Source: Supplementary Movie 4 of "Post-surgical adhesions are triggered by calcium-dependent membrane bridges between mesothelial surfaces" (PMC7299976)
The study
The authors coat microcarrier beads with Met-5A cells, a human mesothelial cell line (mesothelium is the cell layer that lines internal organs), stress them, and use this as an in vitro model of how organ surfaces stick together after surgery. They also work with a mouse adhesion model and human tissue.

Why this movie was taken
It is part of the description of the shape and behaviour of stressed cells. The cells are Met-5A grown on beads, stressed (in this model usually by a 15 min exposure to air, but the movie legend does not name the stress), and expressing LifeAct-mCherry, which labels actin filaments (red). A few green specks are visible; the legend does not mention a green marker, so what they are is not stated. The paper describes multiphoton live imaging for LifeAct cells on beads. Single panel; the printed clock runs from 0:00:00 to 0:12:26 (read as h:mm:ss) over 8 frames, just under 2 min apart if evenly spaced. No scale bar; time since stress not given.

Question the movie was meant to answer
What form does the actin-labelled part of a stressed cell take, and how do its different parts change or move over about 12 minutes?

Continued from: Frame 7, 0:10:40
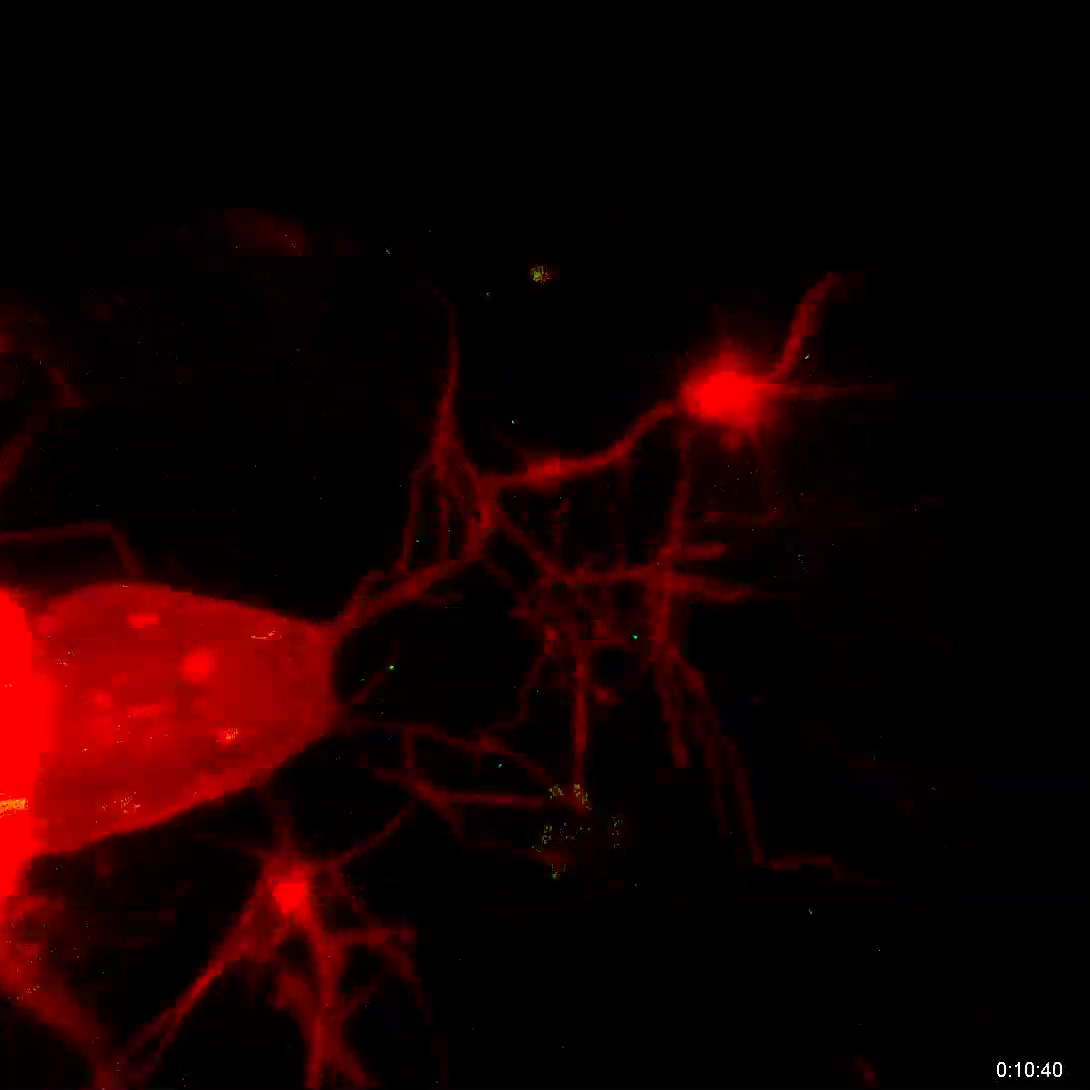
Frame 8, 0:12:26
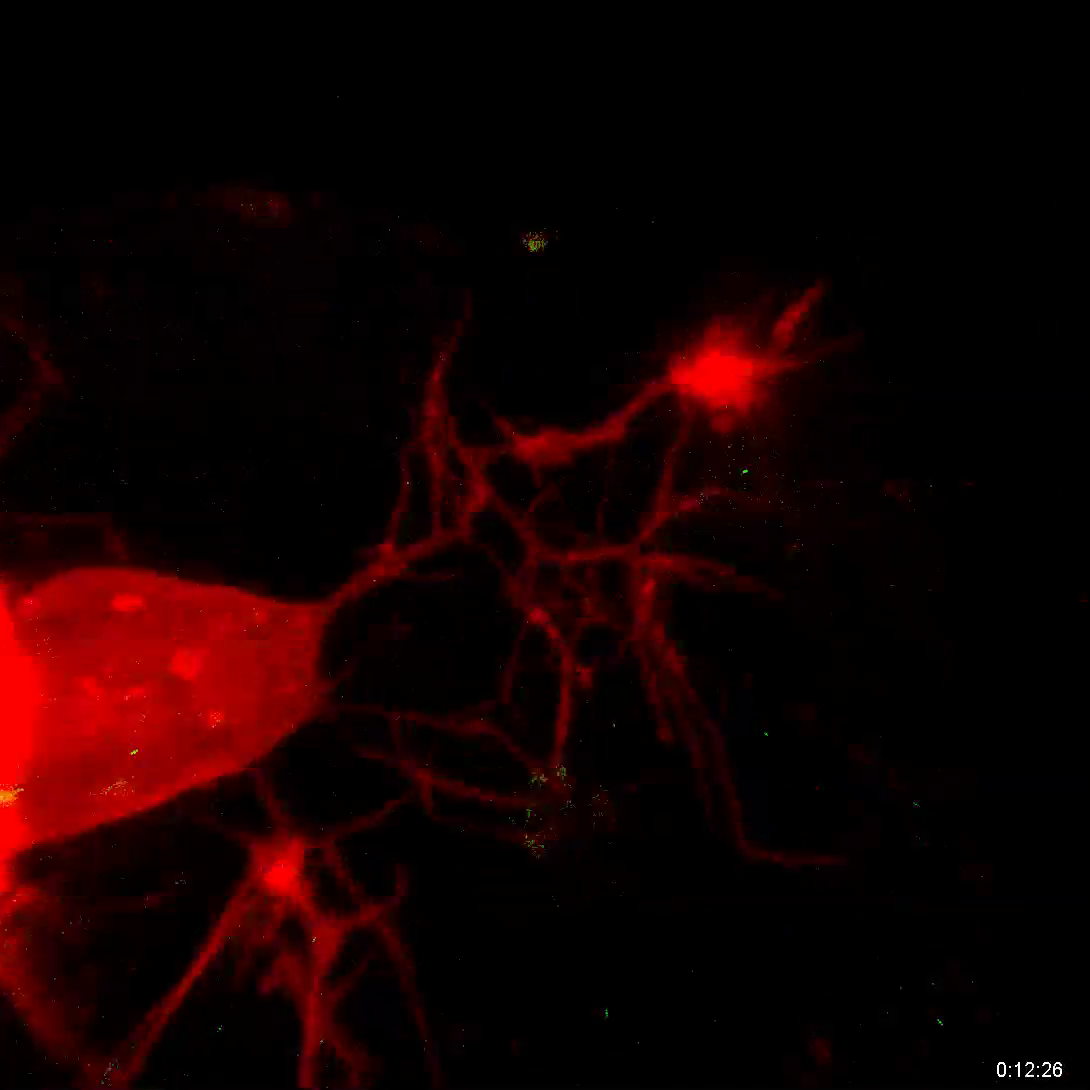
The stressed cell ends the movie with its thick stalks and tapering body intact, while its thin processes are still bending and splaying. The mesh's upper outer prong now rises from its root and curves outward, well apart from its lower partner, by more than the shared upward shift. The process below the mesh keeps its lower end but bows at the top, and the twig tip leans back toward the distal body.

The stalk's swelling broadens to about one and a half times its previous width while its peak dims slightly, as if its contents spread or it turned. A fine strand that already ran from it toward the twig now stands out as a short spike. The distal body looks more spiky, but its side spike tilts upward and its terminal process is shorter and dims at the base, so rotation through depth could explain this. The lower body's side arm turns its tip up, and its bridge persists.

Over twelve minutes, the cell shows a lasting branched scaffold with flexible, reversible fine processes and no clear net advance. The long process descending from the mesh even loses about half its visible length beyond its bend, through retraction or tilting. LifeAct alone cannot separate actin turnover or myosin pulling from passive motion.

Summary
Met-5A cells come from mesothelium, which normally forms a flat, slippery covering. In this movie a stressed cell instead projects a tapering, actin-labelled body that narrows into stout stalks, a mesh of thin processes and two compact bright bodies. The movie's own title calls the projection an akropodium and its moving processes filopodia. This form is already present at 0:00:00, so the movie shows its behaviour, not its origin. The body, stalks and bright bodies persist to 0:12:26, which is consistent with lasting actin bundles. They move mainly by a graded drift, larger at the twig and branch point than at the body, as if the sample slowly tilts.

The fine processes change within each interval of about two minutes, beginning with the twig's swing of about 30 degrees by 0:01:47. At 0:08:53 the downward process in the mesh arches free and a long strand closes a loop; by 0:10:40 both have reversed. By 0:12:26 the mesh's outer prongs have splayed apart. Most motion is therefore flexing around lasting roots, without clear outward advance. The twig's fastest swings, roughly 0.2 to 0.3 degrees per second, lie within the range reported for filopodial tips in other cells, where twist of the actin core drives sweeping and buckling (PMC8960877). Here, actin turnover, motor activity and passive fluid motion all remain possible causes.

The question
The movie answers the question partly. The actin-labelled form is clear from 0:00:00: a broad tapering body, thick branching stalks, thin kinked processes and compact bright bodies with spikes. The contrast in stability is also clear. The body and thick stalks last from 0:00:00 to 0:12:26, while thin processes swing, make or lose apparent contacts and recover, best seen across 0:07:06, 0:08:53 and 0:10:40. On the distal body, neighbouring processes differ: the terminal one is longest from 0:07:06 to 0:08:53 and then shortens, while the side spike reaches farthest at 0:10:40.

True growth, retraction and adhesion are not resolved, because strands can tilt or leave the imaged depth. With one field, no unstressed control and no contacted target, the movie cannot show that stress caused this form or that it binds other cells.

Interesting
1. The long process descending from the mesh loses about half its visible length beyond its bend between 0:00:00 and 0:12:26, more than its slight dimming explains. Its shaft also resolves into near-parallel strands, hinted at 0:05:20 and clear by 0:08:53. It may be retracting while a bundle splays. Low to moderate confidence, because depth could explain both; faster, deeper volumes with actin inhibitors would test this.

2. The downward process keeps its lower end beside a cluster of unidentified specks that drifts with the network. The process may be caught on particles or unlabelled matrix. Low confidence, since similar specks lie on the main body, and a separate cluster above the twig drifts the same way but about twice as far; labelling fibrin or hyaluronan, identifying the specks and gently pulling with a micropipette would help.

3. A swelling near the distal body's stalk base brightens at 0:07:06, stays equally bright to 0:10:40 and broadens at 0:12:26. Within the main body, a bright patch seen from 0:05:20 roughly doubles in area by 0:10:40 and shifts relative to its neighbours. Either could be local actin assembly, or transported cytoplasm or vesicles. Moderate confidence in the changes, low in their cause; a volume marker with LifeAct and photobleaching could separate these.

